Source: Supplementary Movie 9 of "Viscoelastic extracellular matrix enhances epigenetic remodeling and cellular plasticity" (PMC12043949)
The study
The authors culture primary ear fibroblasts from adult mice on alginate gels whose stiffness and stress relaxation are set separately, and test whether the mechanical behaviour of the substrate affects the nucleus, chromatin and cell reprogramming.

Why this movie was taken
It is a fluorescence recovery after photobleaching (FRAP) test in living cells after 24 h on 2-kPa gels. DNA is labelled with Hoechst 33342 (shown in grey); the authors take intensely stained regions as heterochromatin and lightly stained regions as euchromatin. Three panels, one nucleus each: left, elastic gel (labelled no relaxing); middle, slow relaxing (stress relaxation half time about 1000 s); right, fast relaxing (about 200 s). The yellow circle marks the selected euchromatic spot, bleached area about 1 µm across. Methods: 7 pre-bleach images 740 ms apart, a bleaching pulse, then images every 1 s. The printed clock reads 00:00 Pre-bleach at first and 01:59 Post-bleach at the end; it appears to restart at the bleach. Confocal, scale bar 5 µm.

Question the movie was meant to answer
How does Hoechst fluorescence in a bleached euchromatic spot change over time on each of the three gels?

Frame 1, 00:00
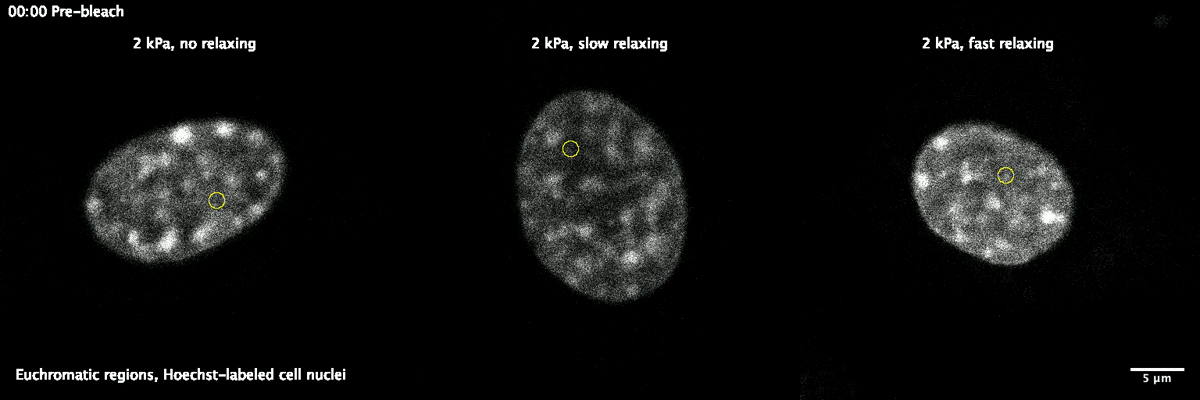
These are nuclei of living mouse fibroblasts, each adapted for 24 h to a gel of the same stiffness but different stress relaxation. In adherent cells generally, actomyosin pulls on the substrate through adhesions, and some of that force reaches the lamina and chromatin through LINC complexes. A relaxing gel yields under the pull, so the force on the nucleus probably differs between the three.

Hoechst binds the minor groove of AT-rich DNA. The compact, intense foci are therefore probably mostly chromocentres, the clustered AT-rich pericentromeric satellites of mouse chromosomes, while the paler nucleoplasm between them is taken as euchromatin; some of the darkest patches may be nucleoli.

The bleach will destroy fluorescence in about 1 µm of euchromatin. Any return must come from intact dye exchanging onto that DNA or from labelled chromatin moving in, so recovery would report chromatin mobility and accessibility together.

For now all three nuclei are unperturbed, and each selected spot lies in paler chromatin and is still fluorescent. The elastic-gel nucleus is elongated with many foci near its edge, the slow-relaxing one is larger with dimmer, more diffuse patches, and the fast-relaxing one is compact with a few strong foci. With one nucleus each, these differences may be ordinary cell-to-cell variation.

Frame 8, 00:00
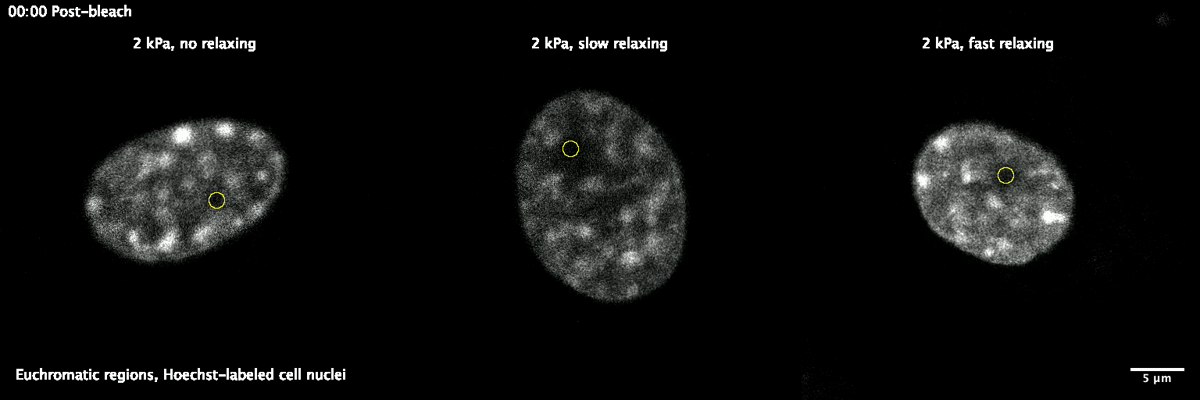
The laser pulse has just destroyed most Hoechst fluorescence in a small patch of euchromatin in each nucleus. The DNA is presumably still there, with its dye now dark. For about six seconds before the pulse the chromatin was essentially still: the chromocentres kept their positions and the selected spots held their signal, so the sudden loss is bleaching rather than chromatin drifting away.

All three targets are hit hard. Relative to the rest of the same nucleus, the spot keeps about 32% of its signal on the elastic gel, 24% on the slow-relaxing gel and 28% on the fast-relaxing gel. Every hole also shades off about 2 to 3 µm from its centre, most widely in the slow-relaxing nucleus, although the loss is easiest to see by eye in the fast-relaxing one because its target started brightest. That halo could come from the spread of the laser beam, or from dye exchanging during the pulse and the delay before this image.

The foci and nuclear outlines stay put, so there is no visible gross collapse. Exciting DNA-bound Hoechst can damage DNA. In laser-damaged HeLa nuclei, chromatin loosening lowered Hoechst signal over tens of seconds (PMC12913851), so local damage here would more likely hide recovery than mimic it.

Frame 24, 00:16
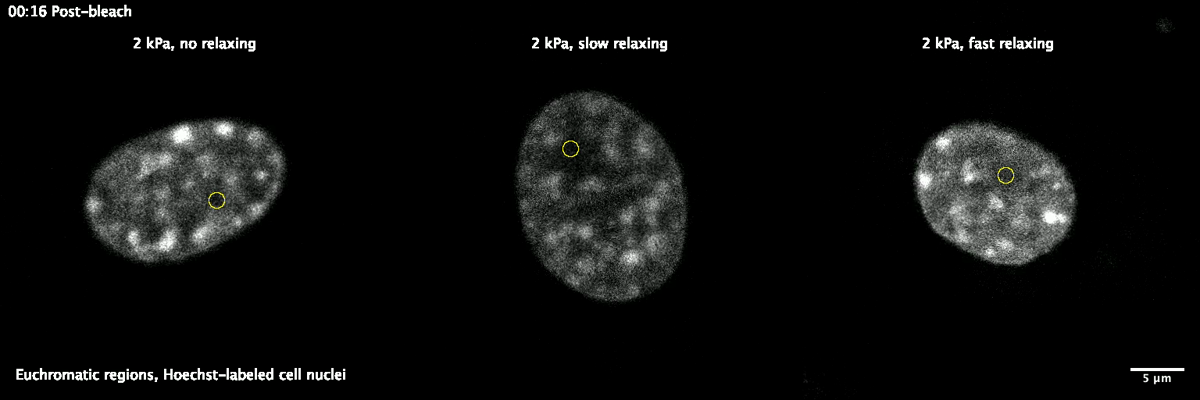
Hoechst signal is returning to the bleached euchromatin in all three nuclei. Relative to the rest of each nucleus, the spot rises in these 16 seconds from 32 to about 48% of its starting level on the elastic gel, from 24 to 40% on the slow-relaxing gel, and from 28 to 56% on the fast-relaxing gel. Most of the gain comes in the first 5 to 10 s. The surrounding halo also fills a little in every nucleus. By eye only the fast-relaxing nucleus shows this clearly, because its chromatin there was brightest.

The quick part may be loosely held intact dye arriving, dye exchanging between sites, or some laser-darkened dye becoming fluorescent again. Wholesale movement of chromatin is unlikely, since the chromocentres keep their arrangement, and in other mammalian nuclei chromatin usually moves only a few tenths of a micrometre in this time. Free dye alone would cross 1 µm in well under a second, so refilling over seconds points to binding and release on DNA. More accessible chromatin could speed this, but one nucleus per gel cannot show that.

The fast-relaxing nucleus shifts by 0.1 to 0.2 µm near 11 s, but its spot had already gained most of this signal and rises as much when the same chromatin is followed.

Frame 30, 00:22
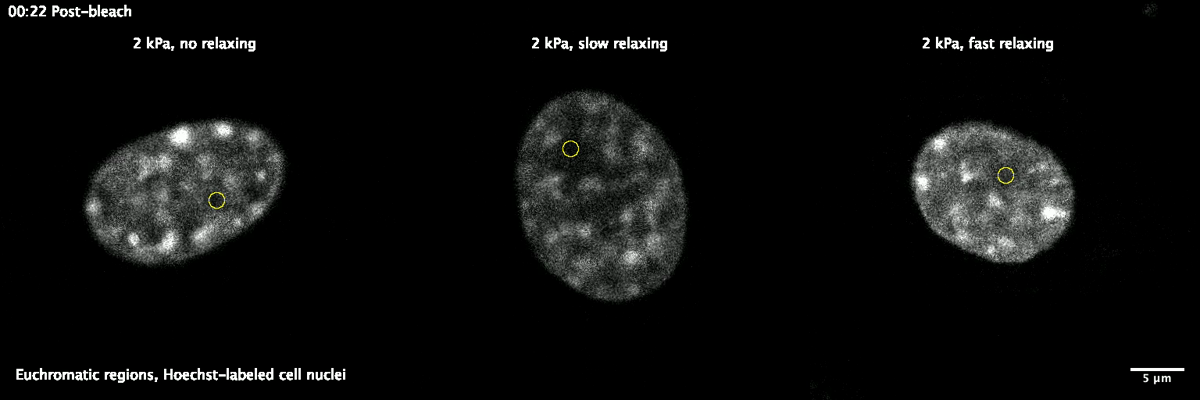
The quick phase of Hoechst return is largely over. Over these six seconds the spots hold near 51% of their starting level on the elastic gel, 42% on the slow-relaxing gel and 57% on the fast-relaxing gel, and the surrounding halos gain only slightly. A fast partial return followed by a near-plateau argues against free diffusion alone; it fits a small mobile or loosely bound fraction, with the remaining DNA holding dye that exchanges more slowly, or not at all.

The visible event is a turn of about 3° in the fast-relaxing nucleus between 20 and 21 s. Its chromocentres move together by a few tenths of a micrometre: those on one side dip while those opposite rise. Because they keep their spacing, the chromatin is carried as a unit rather than remodelled. Fibroblast nuclei can be turned by cytoskeletal motors, but a faint particle outside, about 25 µm from the nuclear centre, jumps about 1.5 µm at the same moment, as expected if the whole image turned. Movement of the gel or sample, or frame alignment during processing, is therefore likelier. The fixed circle now covers slightly different chromatin. The elastic-gel nucleus also steps by about 0.1 µm at 19 to 20 s, while the slow-relaxing one stays essentially in place.

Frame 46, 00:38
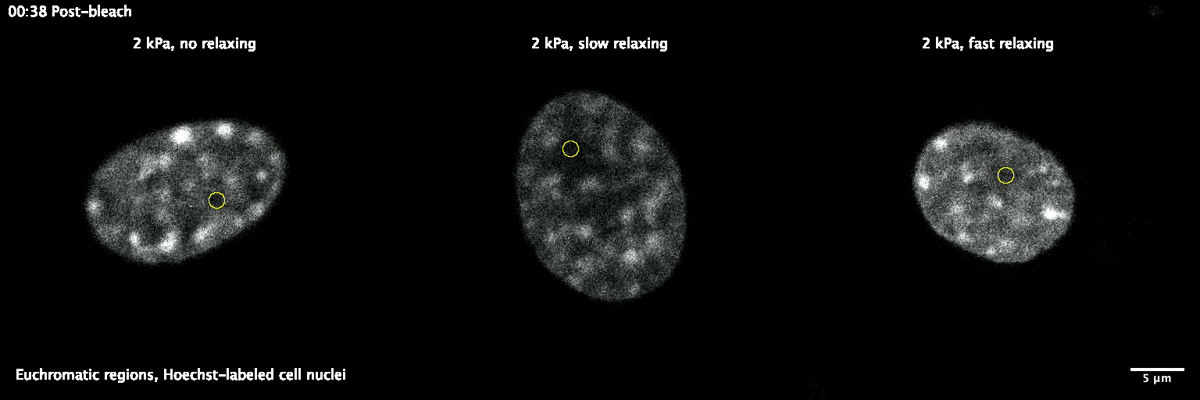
Hoechst now returns to the bleached euchromatin only slowly. From 22 to 38 s the spot on the slow-relaxing gel climbs from about 42 to 50% of its starting level, while those on the elastic and fast-relaxing gels stay near 52 and 55%. The zone just outside each spot keeps filling, reaching about 85% on the elastic and fast-relaxing gels and 66% on the slow-relaxing gel, where the bleach spread widest. Refilling at the edge ahead of the core suggests that intact dye is passed in from neighbouring chromatin, by release and rebinding, while the hardest-hit core lags. The gains are too small to see reliably in single images.

The fast-relaxing nucleus largely keeps the orientation it reached after its earlier turn, but dims overall by several percent after about 33 s. Some interior and lower chromocentres become fainter while small foci near one edge sharpen. Chromatin could be locally rearranging, but slight vertical movement through the thin confocal section would look the same. The main chromocentres and outlines of all three nuclei persist, so there is no sign of global decondensation.

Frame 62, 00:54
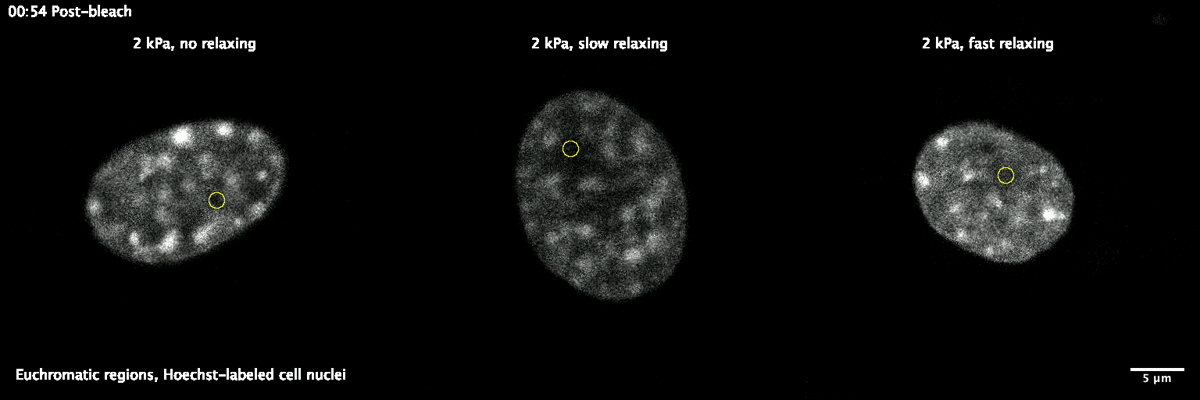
Euchromatin at the three targets has entered a slow phase of Hoechst return. Between 38 and 54 s the spot on the slow-relaxing gel gains a few percent, to about 55% of its starting level, while the elastic and fast-relaxing spots stay near 50 and 55%, unchanged within the noise. Slow unbinding and rebinding would explain this, but so would a limited pool of free dye, since fresh Hoechst can only arrive as fast as it is released elsewhere or enters the nucleus. Part of the core may also hold bleached dye that does not leave, or DNA too damaged to bind new dye. The slow-relaxing and elastic targets lie in naturally pale chromatin, so even complete recovery there would look faint.

The fast-relaxing nucleus creeps back by about 1° against its earlier turn, with its chromocentres keeping their spacing, so that turn was a brief step rather than a continuing rotation. The slow-relaxing nucleus also drifts gently, leaving its target about 0.2 µm from the circle. Both shifts are small against the bleached zone, and the same chromatin followed through them shows no large hidden recovery.

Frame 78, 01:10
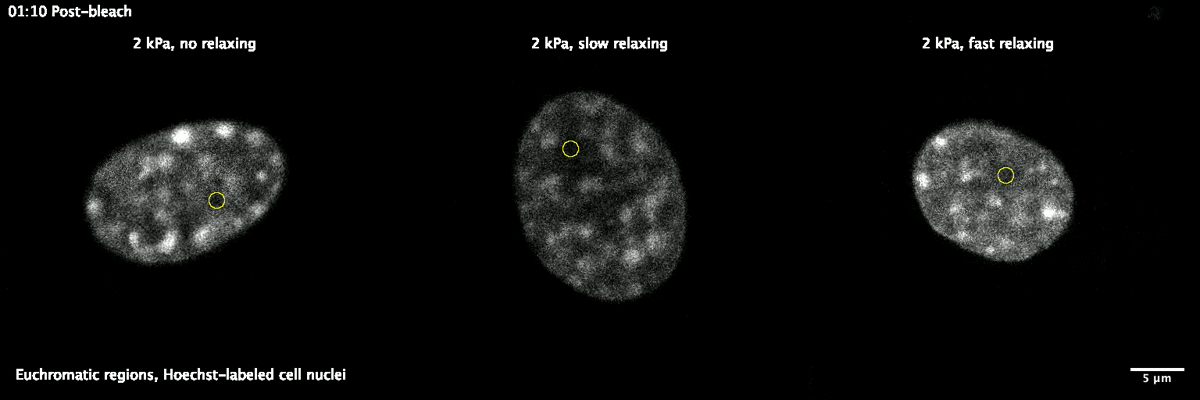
Hoechst return stays slow: from 54 to 70 s the core of each spot hardly changes, at about 53% of its starting level on the elastic gel, 54 to 57% on the slow-relaxing gel and 57% on the fast-relaxing gel. Around the slow-relaxing spot, the nearest chromatin still gains, from about 67 to 73%, so dye is still reaching the edge of that wide hole. A mostly bound dye pool that exchanges slowly remains the likeliest reason for the lagging cores.

In the fast-relaxing nucleus, the overall Hoechst signal, which had been falling, recovers by about 2% during this interval. Bleaching by the imaging laser cannot reverse itself, so part of that dimming was probably the nucleus moving slightly through the confocal section. By contrast, the slow-relaxing nucleus goes on dimming gently, which imaging bleach could explain, while the elastic-gel nucleus holds its brightness. Chromocentres in all three keep their arrangement. The slow-relaxing nucleus has drifted to about 0.3 µm from its original position at the target.

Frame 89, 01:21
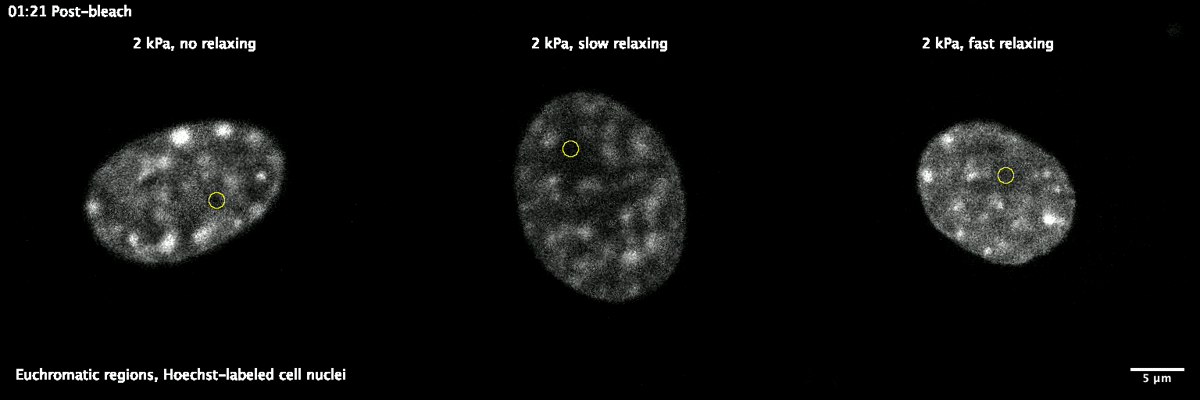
Hoechst at the three euchromatic spots stays on its slow course through 81 s, near 50% of its starting level on the elastic gel, 58% on the slow-relaxing gel and 57% on the fast-relaxing gel. This remains consistent with most dye being held by repeated rebinding to DNA.

The clear change is a second abrupt turn of the fast-relaxing nucleus, about 4.5° between 80 and 81 s. It goes the opposite way to the first turn and overshoots the starting orientation: the chromocentres that dipped before now rise, those opposite sink, and all keep their spacing, so the chromatin is carried rigidly. The faint particle more than 15 µm outside the nucleus jumps nearly 2 µm at the same moment, in the direction and by the distance expected if the whole image turned about the nucleus. A sudden turn that reverses an earlier one and includes material far outside the nucleus is hard to explain by cytoskeletal motors; movement of the gel or sample, or frame alignment during processing, fits better. The fixed circle now sits up to about 0.4 µm off the chromatin it covered before, so from here that spot has to be followed with the nucleus rather than in the circle.

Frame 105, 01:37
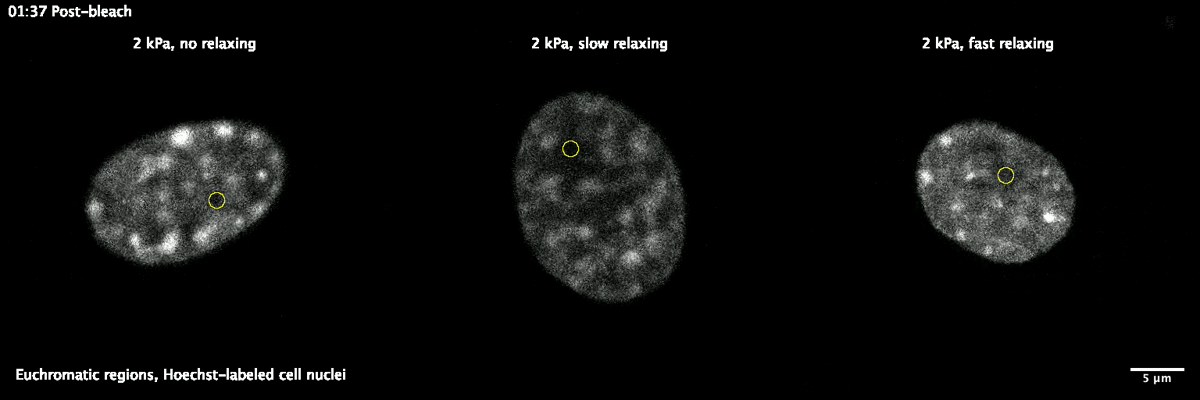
Hoechst at the bleached euchromatin stands near 52% of its starting level on the elastic gel, 60% on the slow-relaxing gel and 63% on the fast-relaxing gel by 97 s. The elastic spot has been flat since about 16 s, whereas the slow-relaxing one has kept inching upward. The step in the fast-relaxing spot, from 57%, came with the nucleus's turn, so it probably owes something to a changed section rather than to sudden dye binding.

In the fast-relaxing nucleus, the optical section probably now passes through a slightly different layer of chromatin. The nucleus dims further, several interior foci fade, the brightest chromocentre shrinks, the focus beside the target narrows to a streak, and a faint band of chromatin shows along the lower edge. The dimming is strongest along the edge nearest the target and the outline shrinks slightly, so vertical drift or tilt is likelier than decondensation, though local rearrangement is possible. After its abrupt turn this nucleus eases back by about 1°, in the opposite sense, and the outside particle shifts with it, again favouring sample movement or image alignment over motors inside the cell.

The elastic-gel and slow-relaxing nuclei keep their chromatin arrangement, although the slow-relaxing one has drifted about 0.4 µm at its target.

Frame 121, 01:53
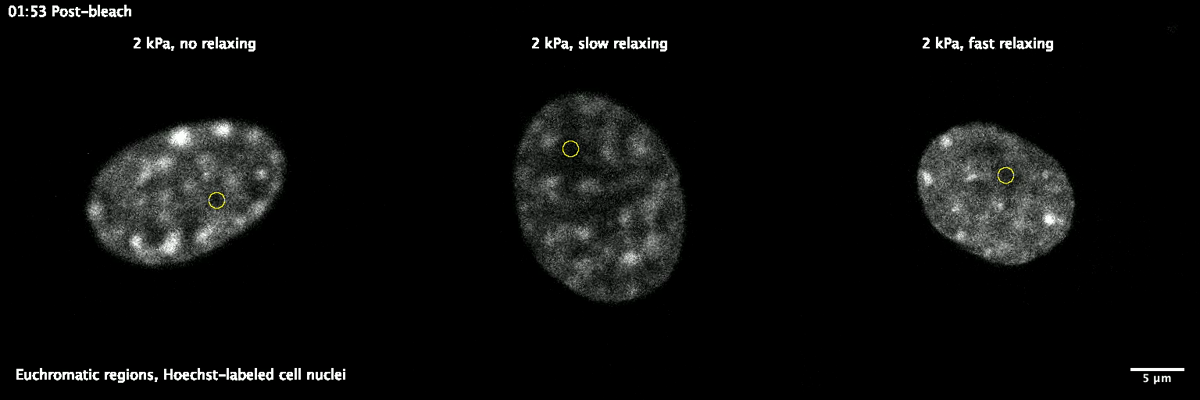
Hoechst in the bleached euchromatin has nearly levelled off: at 113 s the spots stand at about 53% of their starting level on the elastic gel, 62% on the slow-relaxing gel and 61% on the fast-relaxing gel. The chromatin just outside them has filled further, to about 88, 75 and 90%. Most intact dye therefore probably rebinds on its way in, and part of each core may hold dye or DNA that does not exchange within two minutes.

The largest change is a general dimming of the fast-relaxing nucleus, from about 82 to 74% of its starting brightness, mostly in the first 12 s of this interval. The other two nuclei hold steady and chromocentres here fade unevenly, with small ones near the edge and below the target losing most, so the nucleus is probably leaving the focal plane rather than losing dye or decondensing. It also slides about 0.15 µm in the first 3 s with a further turn of under 1°, then nearly holds its position. Seen in the fixed circle, the target seems to darken again; measured against the rest of the nucleus it does not.

The elastic-gel nucleus turns slowly by about 1° while its foci keep their spacing, and the slow-relaxing nucleus retains its chromatin arrangement.

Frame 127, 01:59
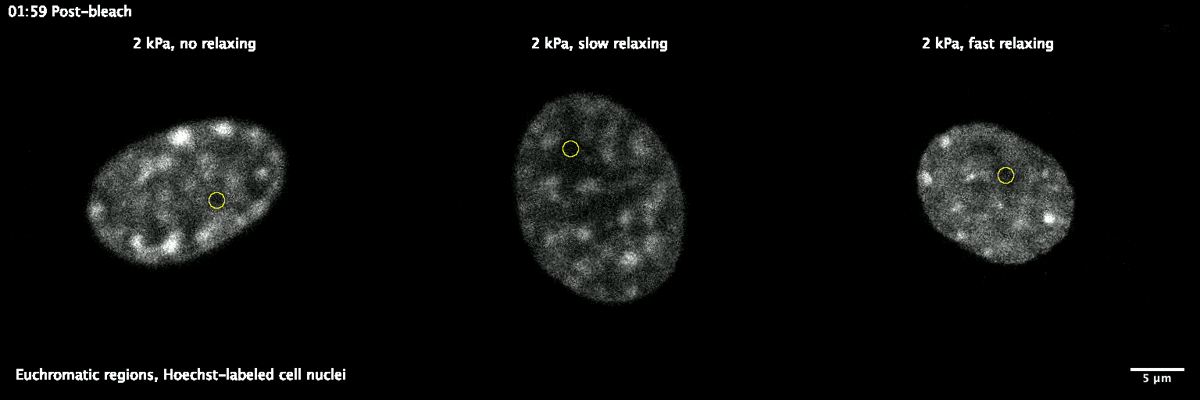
Hoechst in the three euchromatic spots holds steady over these last six seconds, at about 55% of its starting level on the elastic gel and 62% on the slow-relaxing and fast-relaxing gels. The chromocentres of all three nuclei nearly hold their positions, and small changes in faint foci are no larger than noise.

Over two minutes, then, bleached euchromatin recovers partly in every nucleus. About a third of the lost signal returns on the elastic gel and about half on each relaxing gel, counted from the first image after the pulse. A quick rise in the first 10 s or so was followed by slow filling, most complete at the edges of each hole. Repeated rebinding to DNA and a small free-dye pool could explain the slow part, and the lasting core deficit may be dye or damaged DNA that does not exchange. The spots still look dim because they began pale, recovered incompletely, and in two nuclei lie in an image that dimmed overall. The lower elastic value would fit less accessible euchromatin, but with one nucleus per gel, uneven bleaching and shifting nuclei, it cannot establish that. That would need drift-corrected intensities, normalised in this way, from many nuclei.

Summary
Hoechst binds AT-rich DNA in these living fibroblast nuclei, brightening compact foci, probably chromocentres, above paler euchromatin. Before the pulse the chromatin was essentially still. The pulse darkened Hoechst in a small patch of euchromatin per nucleus, with a halo reaching 2 to 3 µm, while presumably leaving the DNA in place. Signal then returned partly in all three nuclei: quickly in the first 10 s or so, then slowly, with the edges of each hole filling further than its core. Intact dye released and rebound on neighbouring DNA is the likeliest source; some laser-darkened dye becoming fluorescent again could add to the quick part.

Main chromocentres kept their arrangement, so chromatin did not visibly decondense. The fast-relaxing nucleus turned about 3° at 20–21 s, turned back about 4.5° at 80–81 s, and slid about 0.15 µm near 98–100 s. A particle far outside it moved along, so this was probably the sample or image alignment. It also dimmed to about three quarters of its starting brightness, unevenly, probably partly from focus change.

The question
On all three gels, Hoechst in the euchromatic spot falls sharply at the bleach and recovers partly within two minutes. Followed with the nucleus and compared with the rest of it, the elastic spot goes from 32% of its starting level to about 48% by 16 s, then changes little (about 55% at the end). The slow-relaxing spot goes from 24 to 40% by 16 s and keeps climbing to about 62%. The fast-relaxing spot goes from 28 to 56% by 16 s and ends near 62%. So about a third of the loss returns on the elastic gel and about half on each relaxing gel. By eye the spots just look dim, because they began pale and the slow-relaxing and fast-relaxing nuclei dimmed overall. The movie does not establish a ranking of gels: there is one nucleus per gel, bleach depth and width differ, and nuclei shift under their circles.

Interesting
First, the edges of each hole refill more completely than the core, which stays roughly 40 to 45% short. Part of the core may hold dye or damaged DNA that does not exchange; confidence in the pattern is fairly high, in the cause low. Repeating the bleach at lower laser doses, with a labelled histone to follow the DNA and γH2AX staining, would separate slow exchange from damage.

Second, the elastic spot levels off early while the slow-relaxing spot keeps filling. Less accessible euchromatin on the elastic gel could do this, but so could the wider bleach in the slow-relaxing nucleus; confidence is low. Many nuclei with matched bleach depth, plus an accessibility assay such as ATAC-seq, would test it.

Third, interior foci in the fast-relaxing nucleus shrink or fade. Local heterochromatin loosening is possible, but its overall signal partly rebounds around 70 s and its outline shrinks later, so vertical drift with some imaging bleach is likelier. Z-stacks using a labelled histone and unbleached control nuclei would distinguish these.

